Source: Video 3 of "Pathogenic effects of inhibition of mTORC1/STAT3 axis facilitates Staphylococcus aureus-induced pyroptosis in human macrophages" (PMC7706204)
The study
The authors use macrophages derived from the human THP-1 cell line (PMA, then IFN-γ and LPS to polarise them to the M1 type). They infect them with S. aureus or treat them with inhibitors, and ask whether mTORC1 and STAT3 influence pyroptosis, a caspase-dependent form of cell death.

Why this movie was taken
It is part of the tests of the STAT3 inhibitor Stattic. The caption gives 100 µM Stattic for 1 h and mentions no bacteria. One field, filmed on a laser confocal microscope; the image is greyscale, looks like transmitted light, and no fluorescent marker is stated. Blue arrows, added by the authors, mark selected cells. No clock or scale bar is visible in the frames seen; frame interval and scale are not stated, and it is unclear whether filming covers the treatment hour or follows it.

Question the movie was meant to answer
Do the shape and condition of macrophages change with Stattic treatment, and if so, how?

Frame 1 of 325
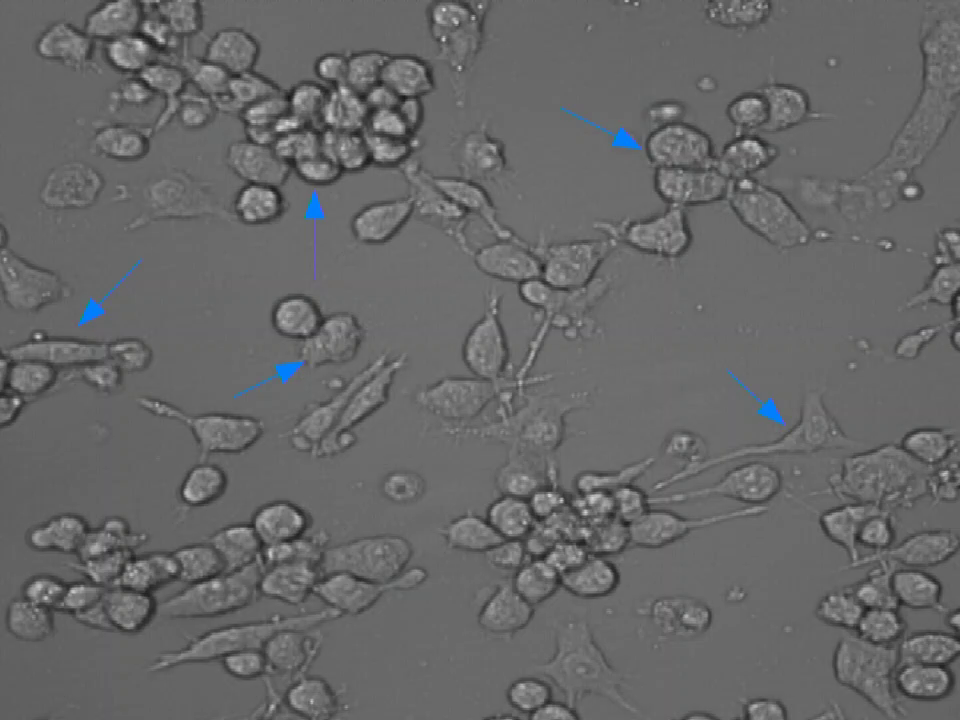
These are human THP-1 macrophages, monocytic cells that PMA makes adherent and IFN-γ plus LPS push toward an inflammatory M1 state. Normally actin-driven protrusions and adhesions set their shape, while ion pumps and an intact plasma membrane hold their volume. In pyroptosis, inflammatory caspases cleave gasdermin D, whose fragments open membrane pores; known consequences are water influx, ballooning and often lysis. STAT3 carries cytokine signals to the nucleus as a phosphorylated dimer, and Stattic blocks its SH2 domain. Stattic is also thiol-reactive and kills STAT3-null cells; 100 µM is ten times the dose many studies use [PMC7948742], so damage here need not come from STAT3 loss.

At this moment the population is mixed but largely intact. Many cells are round and piled in tight clusters, others are spindle-shaped or send out long, thin processes, and a few lie flat. Most keep a sharp refractile border, consistent with closed membranes, and the arrowed cell in the central pair has a ragged, ruffled edge on the substrate. A few pale, granular bodies without a refractile border, right of the lower central cluster and at the left, are probably cells that died earlier. Widespread ballooning is absent. Rounding could reflect weak adhesion, incomplete differentiation or early drug stress; this may not be an untreated baseline.

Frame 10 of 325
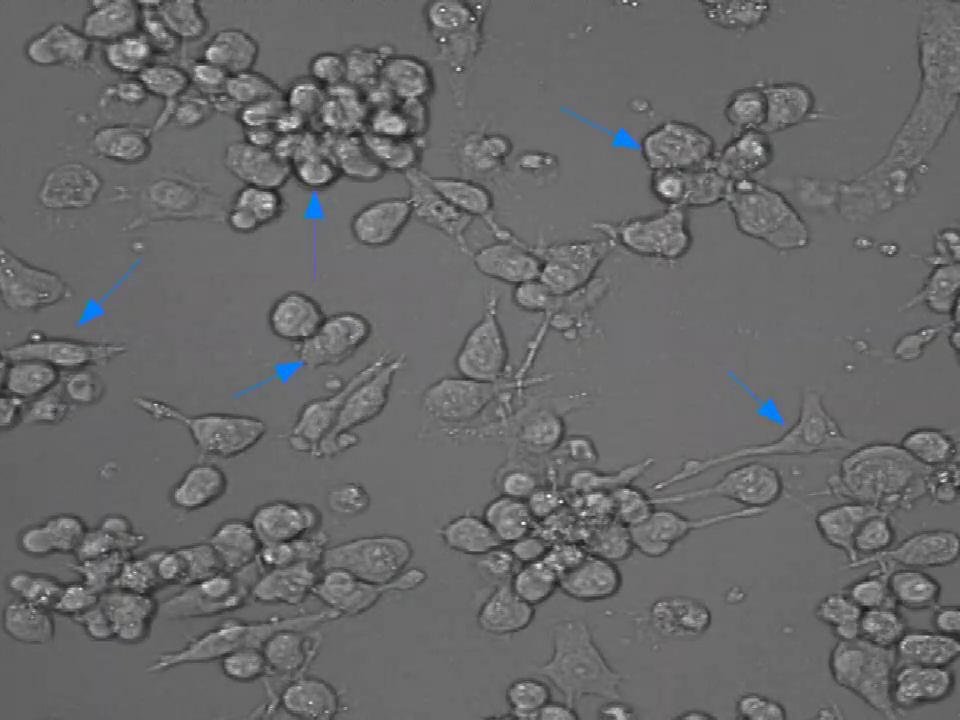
Several macrophages are starting to lose the hold of their actin cortex on the plasma membrane. Smooth, rounded lobes appear on cells in the lower-left cluster, on a compact cell beside the large upper cluster, and on the arrowed cell of the central pair, where the lobe swells away from its still ragged, attached edge. Most emerge early and persist, suggesting that cortical repair is failing to retract them, though the unknown frame interval limits this. Cytoplasmic pressure probably inflates membrane where cortical links weaken; water entry could add to it. Thiol damage by Stattic, early pyroptosis or apoptosis could each produce such blebs, so they do not identify the pathway.

Adhesion is uneven: the round cell at the tip of the arrowed spindle cell quickly shifts beneath it, and a few loose cells drift, probably with the medium. The spindle cells keep their long processes, so collapse is not general, and no lysis is evident.

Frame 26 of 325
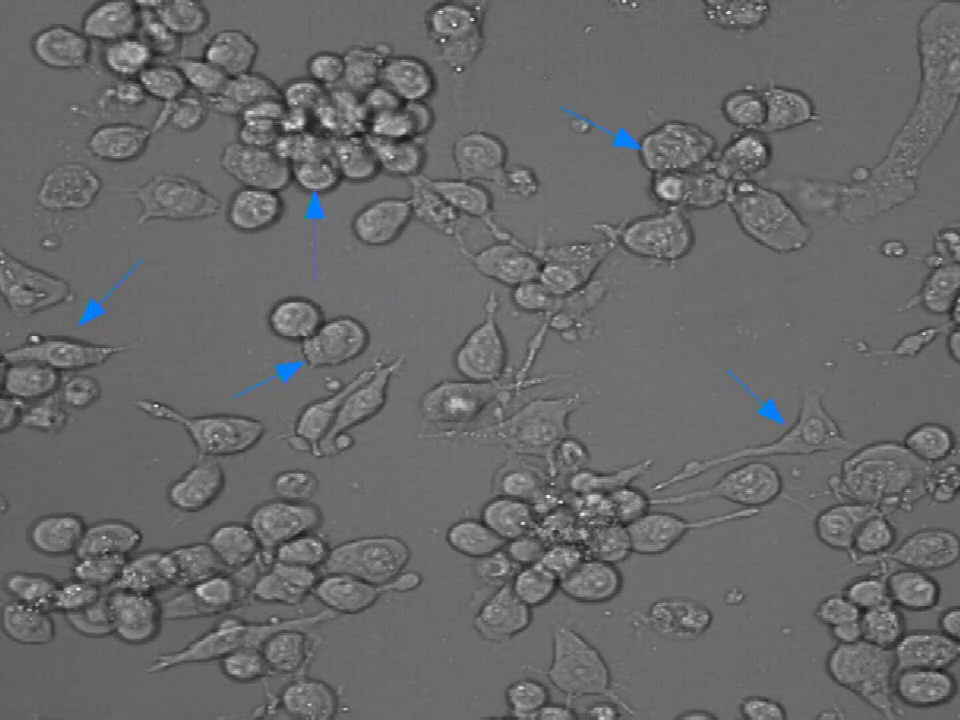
The blebbing cells are regaining single, compact outlines, so I would withdraw the earlier suggestion that cortical repair was failing. In the arrowed cell of the central pair, the lobe and body merge into one rounded cell while the ragged edge stays attached; the compact cell below the large upper cluster and a multilobed cell to that cluster's right do the same, as does the cell at the upper left end of the lower-left cluster. Actin and myosin probably rebuilt a cortex under the bulging membrane and evened out tension. Water entry could also smooth the lobes, but the cells do not clearly enlarge, so swelling remains unproven. Repair is not universal, since the cell at the bottom of the lower-left cluster stays two-lobed.

Other cells still reshape actively: a rounded cell above the lower central cluster flattens into a pointed, spread form, whereas a spread cell near the bottom narrows. A rounded cell left of centre, already tethered to its tailed neighbour by a thin strand, elongates along that strand. This argues for functional cytoskeletons rather than widespread pyroptosis. The bright spot below the teardrop-shaped cell is a loose cell or fragment drifting overhead, since it crosses the field from the right-hand spindle's process during this interval.

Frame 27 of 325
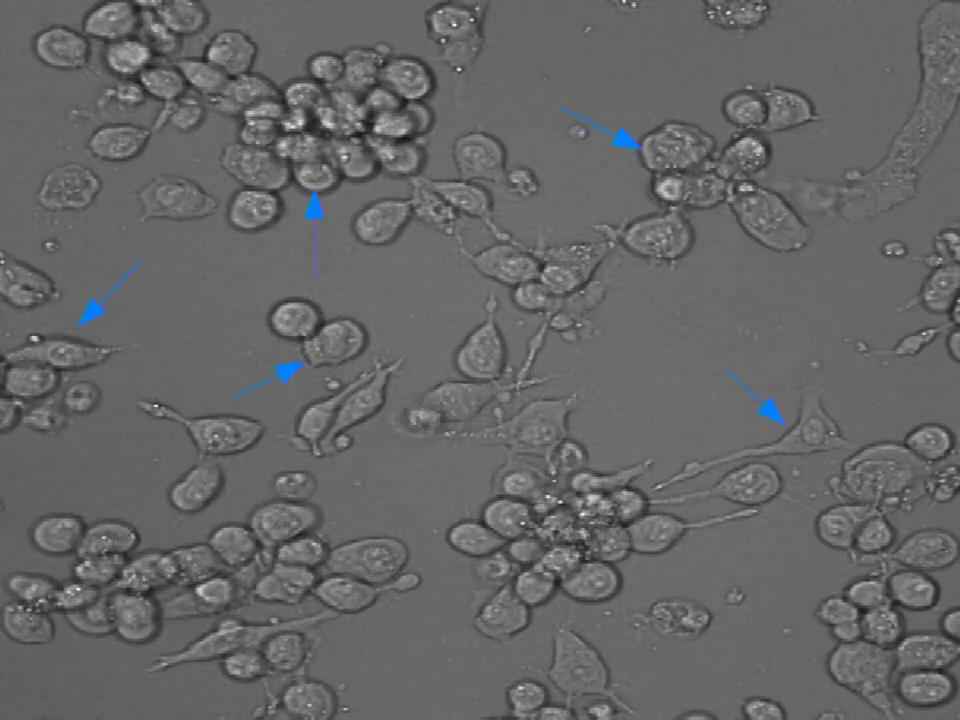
Most macrophages hold their shape over this single interval, so the rounded outlines regained earlier are at least briefly stable. The arrowed cell of the central pair stays compact with its ragged edge still attached, the clusters keep their form, and no cell visibly balloons or lyses.

The bright body near the teardrop-shaped cell has slid off the flat cell beneath it and now lies at that cell's edge as a small, granular object. This supports the earlier reading of a loose cell or large fragment overhead, and the flat cell remains intact, so the brightness was not damage inside it. Medium flow probably carries it, though a weak tether or crawling is possible.

The spread cell at the left margin draws in its pointed side and becomes narrower. Local loss of adhesion with actomyosin contraction probably causes this; ordinary migration could look the same, so it is not evidence of a Stattic effect by itself.

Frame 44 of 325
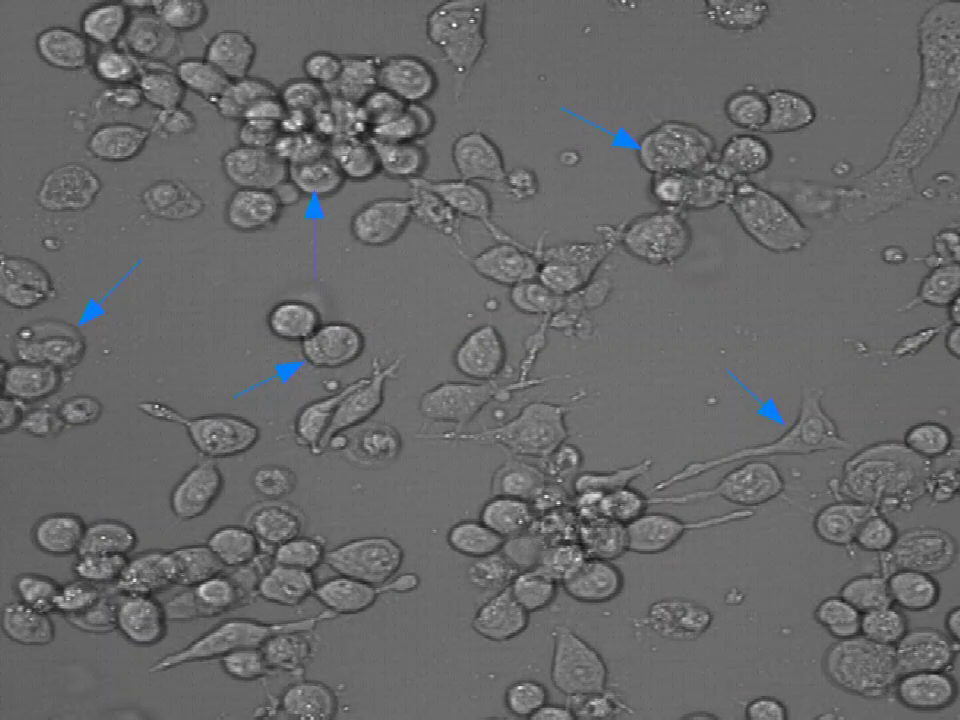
Some macrophages now pass from detachment to apparent membrane failure, which weakens my earlier reading that functional cytoskeletons argued against spreading lytic death. The arrowed spindle cell at the left margin first pulls in its process, leaving a thin remnant on the substrate, then rounds up. It ends as a pale, smooth envelope around a denser body, probably the nucleus and collapsed cytoplasm.

The flat cell left of the large upper cluster likewise loses its points and rounds, but then abruptly becomes faint, shrunken and granular. Leaking cytoplasm would lower its refractive index and dull its border, so this looks like lysis. A cell atop the lower-left cluster and one near the right margin also turn pale.

Rounding followed by swelling fits gasdermin pores, but Stattic's thiol toxicity could cause similar necrosis. Death is asynchronous: the right-hand arrowed spindle keeps its processes, and the arrowed cell of the central pair stays refractile as its ragged edge smooths, perhaps through loosening adhesion.

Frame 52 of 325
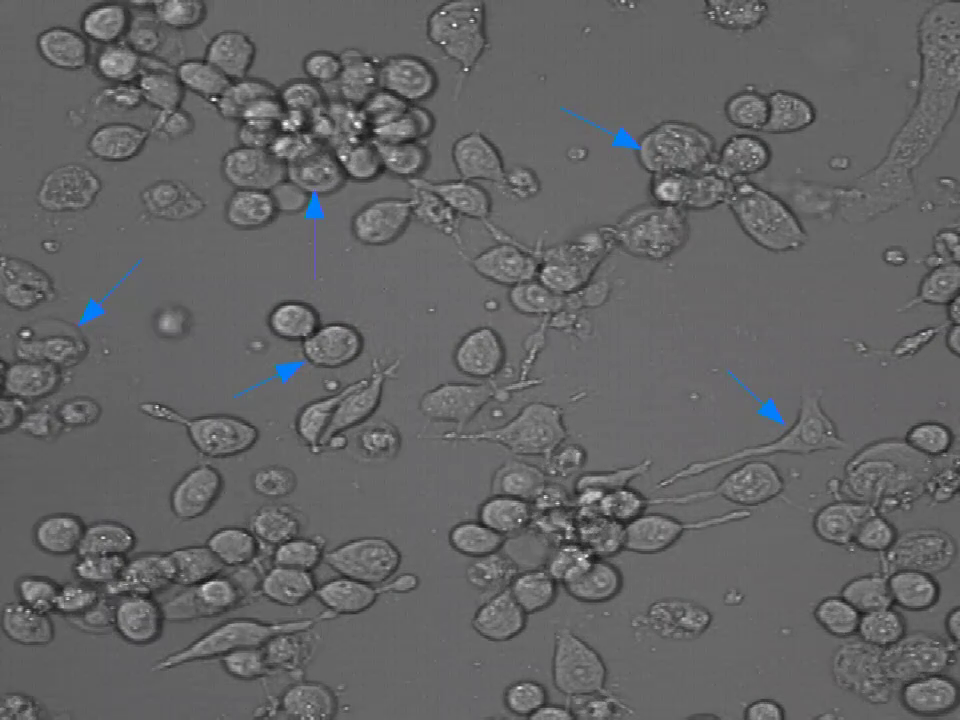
Membrane failure is spreading to more macrophages, still cell by cell. In the lower-right group, a large round cell loses its sharp border and collapses into a faint, irregular granular remnant early in the interval, and its neighbour also becomes pale and ragged. The cell below the upper-right arrowed group and one at the left margin lose contrast too. Escaping cytosol probably lowers their refractive index, leaving organelles and cytoskeletal residue attached.

The arrowed cell at the left margin keeps a fainter, thin envelope around its dense body, consistent with membrane lifting from a collapsed interior. Beneath the large upper cluster, a smooth, pale lobe enlarges progressively, suggesting fluid entry where the cortex no longer restrains the membrane. Pyroptotic pores or Stattic-induced thiol damage could produce both patterns.

The central pair stays refractile and the right-hand arrowed spindle keeps its processes, so susceptibility differs. The blurred body beside the pair is probably a floating cell or fragment settling into focus, not a newly blebbing cell.

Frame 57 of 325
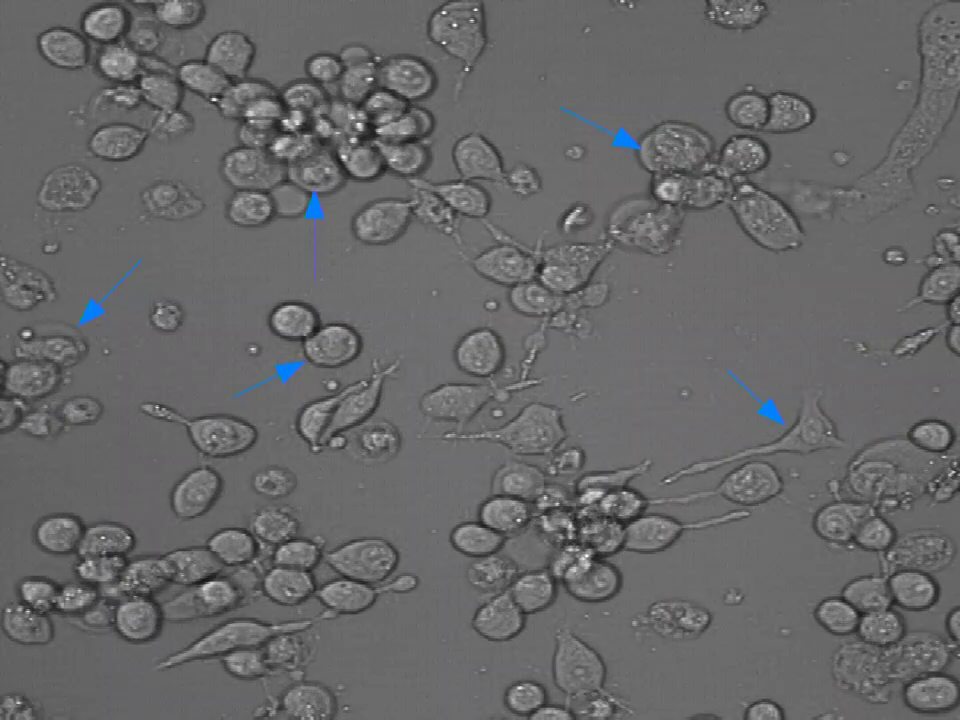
The macrophage below the upper-right arrowed group, already low in contrast, is now separating into two compartments: a smooth, pale envelope lifts off its side while the granular interior draws into a denser mass. The lift is visible by the second frame of the interval and is widest at the end. Water probably enters through a leaky membrane that has lost its cortical attachment, while the nucleus and cytoskeletal residue stay put. This resembles the arrowed cell at the left margin, so the two probably share a route to death. Ballooning of this kind fits gasdermin pores, but thiol-driven necrosis could look the same.

The pale lobe beneath the large upper cluster persists without bursting. The central pair and right-hand arrowed spindle barely change, so death remains cell by cell.

The floating body near the pair settles into focus as a small granular object, more like a fragment or shrunken dead cell than an intact macrophage. A bright sliver drifting off the central chain of cells is probably loose debris, not a local injury.

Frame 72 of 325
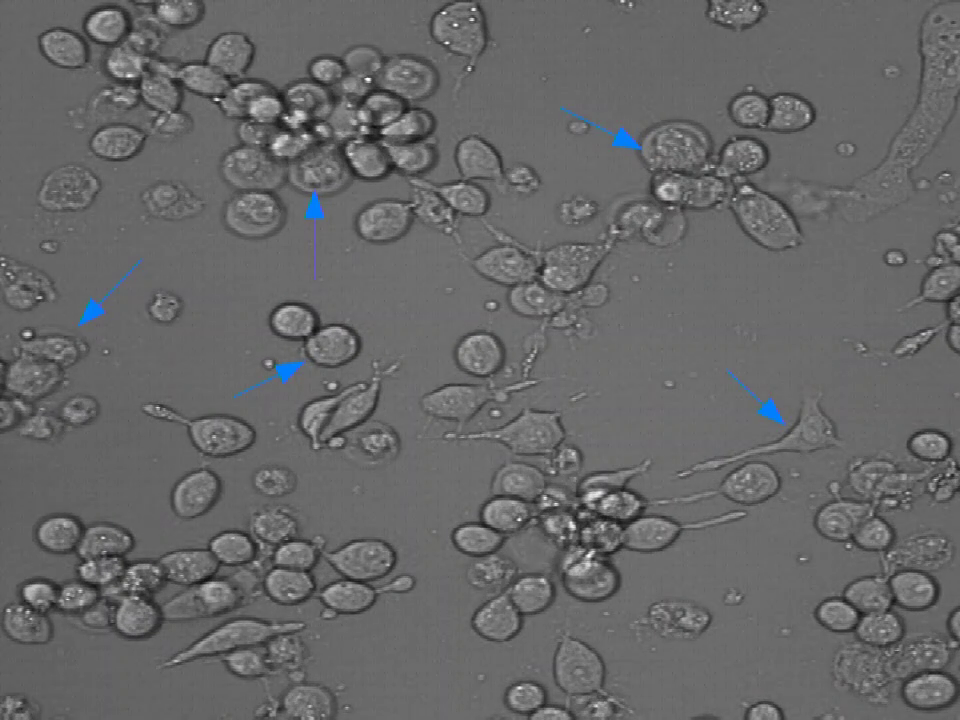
Some macrophages now swell as whole cells, giving clearer evidence of volume gain than the earlier rounding. Beneath the large upper cluster, the pale lobe abruptly merges with its granular neighbour early in the interval. It was probably a giant bleb of that cell, which becomes one larger sphere with its interior visible inside a pale rim. Loss of the cortical constriction could let the contents redistribute, while water influx adds volume. At the top of the same cluster, another smooth, pale lobe inflates to about cell size while the granular body beside it shrinks, as if fluid cytoplasm drains into the bleb. The arrowed cell of that cluster and its neighbour also pale and widen, as does a cell at the cluster's upper right, so this state is spreading.

Near the right margin, a large, thin balloon disappears mid-interval and leaves granular remains, consistent with rupture; the arrowed cell at the left margin also loses its envelope. Ballooning followed by envelope loss resembles pyroptotic lysis, but thiol-driven necrosis still fits. The central pair remains compact and refractile, while the right-hand arrowed spindle only slightly shortens its long process.

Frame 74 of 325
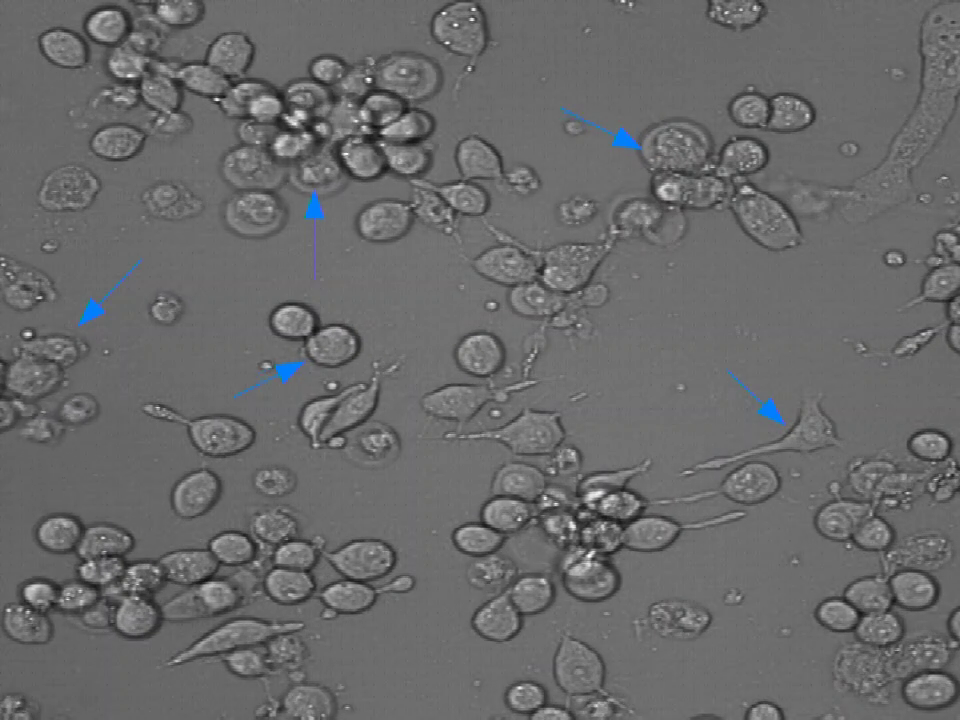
A giant bleb now ruptures or suddenly deflates: the smooth, pale lobe that had inflated at the top of the large upper cluster vanishes between one image and the next, leaving only granular bits beside its shrunken body. A slow leak would have faded over several images, so its membrane probably gave way at once. The swollen cell at the cluster's upper right widens and pales in the same step, with an inner body, probably the nucleus, standing out. It may simply relax into the freed space, or its own permeable membrane may be letting in water.

The arrowed cell of that cluster shows a fainter rim around a more compact interior, as expected if cytosol is diluted or lost. Below the upper-right arrowed group, the dying cell's granular body looks rounder while its thin envelope persists, and the merged sphere beneath the upper cluster and the swollen cell above it also keep their outlines, so ballooning need not lead to immediate rupture. The central pair and right-hand arrowed spindle scarcely change, so cells still differ in timing or susceptibility. Nothing here separates gasdermin pores from Stattic's thiol toxicity.

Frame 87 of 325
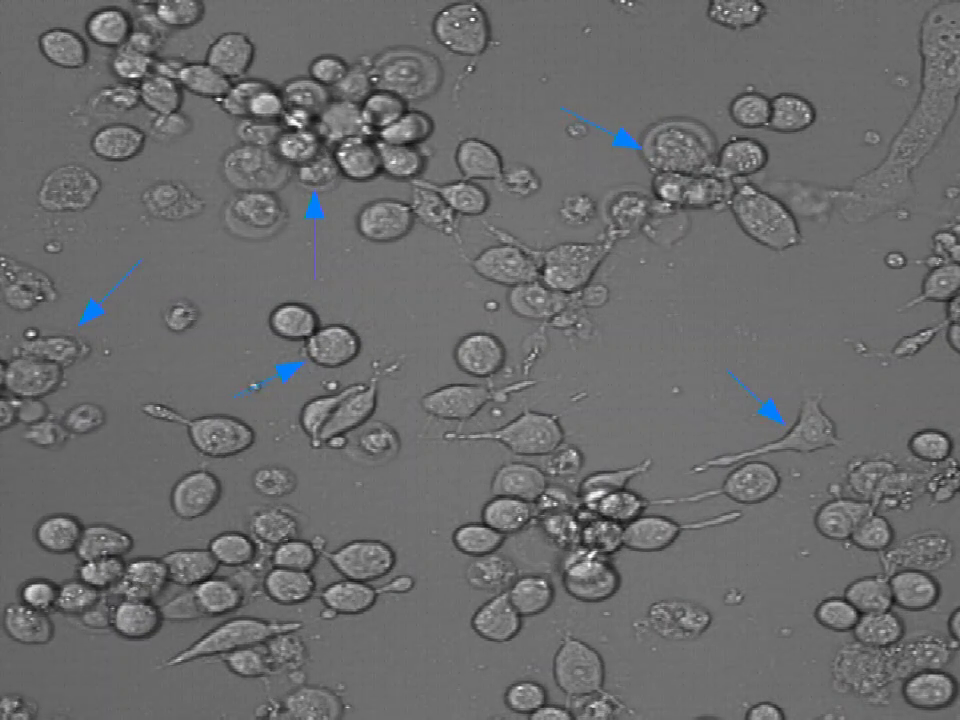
Most swollen macrophages now leak slowly rather than burst. Beneath the large upper cluster, the lower balloon's rim fades steadily while its granular interior pulls inward, leaving a wide, clear gap. The arrowed cell there also shrinks to a compact body inside a faint envelope, and the cell at the cluster's upper right becomes paler around its inner body. Cytosol is probably escaping or becoming diluted through a permeable membrane, while the nucleus and cytoskeletal residue condense. Below the upper-right arrowed group, the earlier balloon fades almost to background around a tighter remnant.

The arrowed cell of that group widens its clear rim slightly, and a round cell near the bottom edge also pales, so this state is still spreading. Gradual fading with the envelope kept would fit pores, but nonspecific membrane damage could do the same.

The central pair stays refractile. The right-hand arrowed spindle withdraws its long process a little further, probably through weakening adhesion or contraction, without visible swelling.

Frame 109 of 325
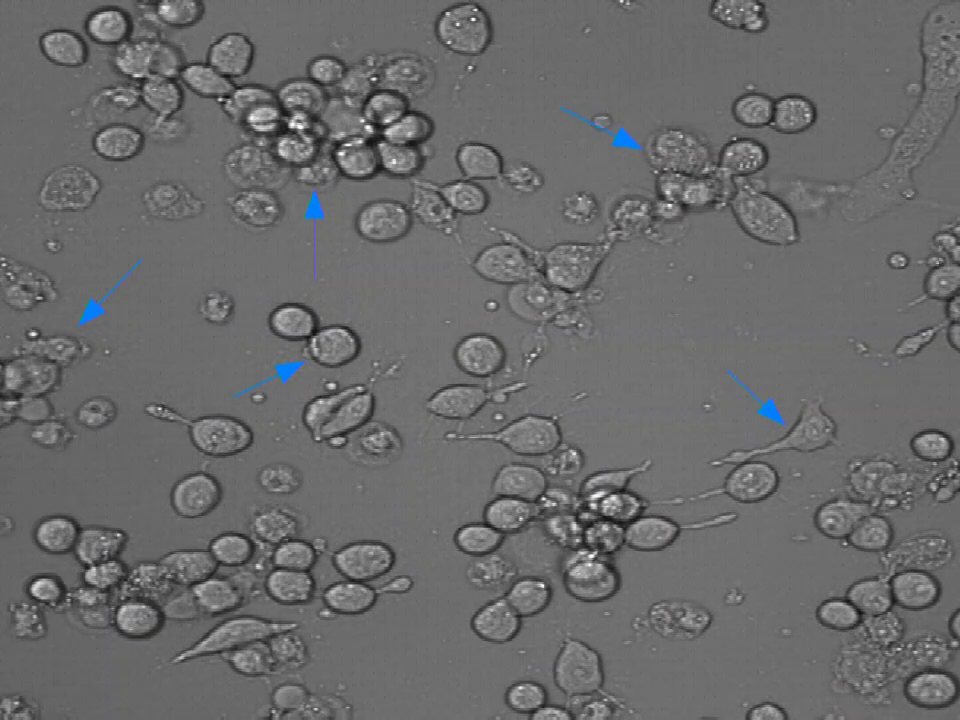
The envelopes of swollen macrophages are now failing, and new cells are joining them. The arrowed cell in the upper-right group keeps its balloon for most of the interval, then largely loses the clear rim near the end, leaving a granular body still in place. That suggests rupture or sudden deflation. The balloon beneath the large upper cluster instead fades gradually to a bare remnant, so slow leakage also occurs.

In the lower-left cluster, several cells lose their refractile borders and become faint and granular, and one at its left end shrinks to a ragged remnant. A cell in the lower-right group pales too, while a broad, granular cell appears in the upper-left chain, probably swelling. Residue probably stays behind because organelles and cytoskeleton cannot pass out as freely as soluble cytosol; in pyroptotic cells, soluble proteins of all sizes escape while organelles are retained [PMC10611922].

The central pair remains refractile, and the right-hand arrowed spindle shortens its process further without ballooning. The death pathway is still unresolved.

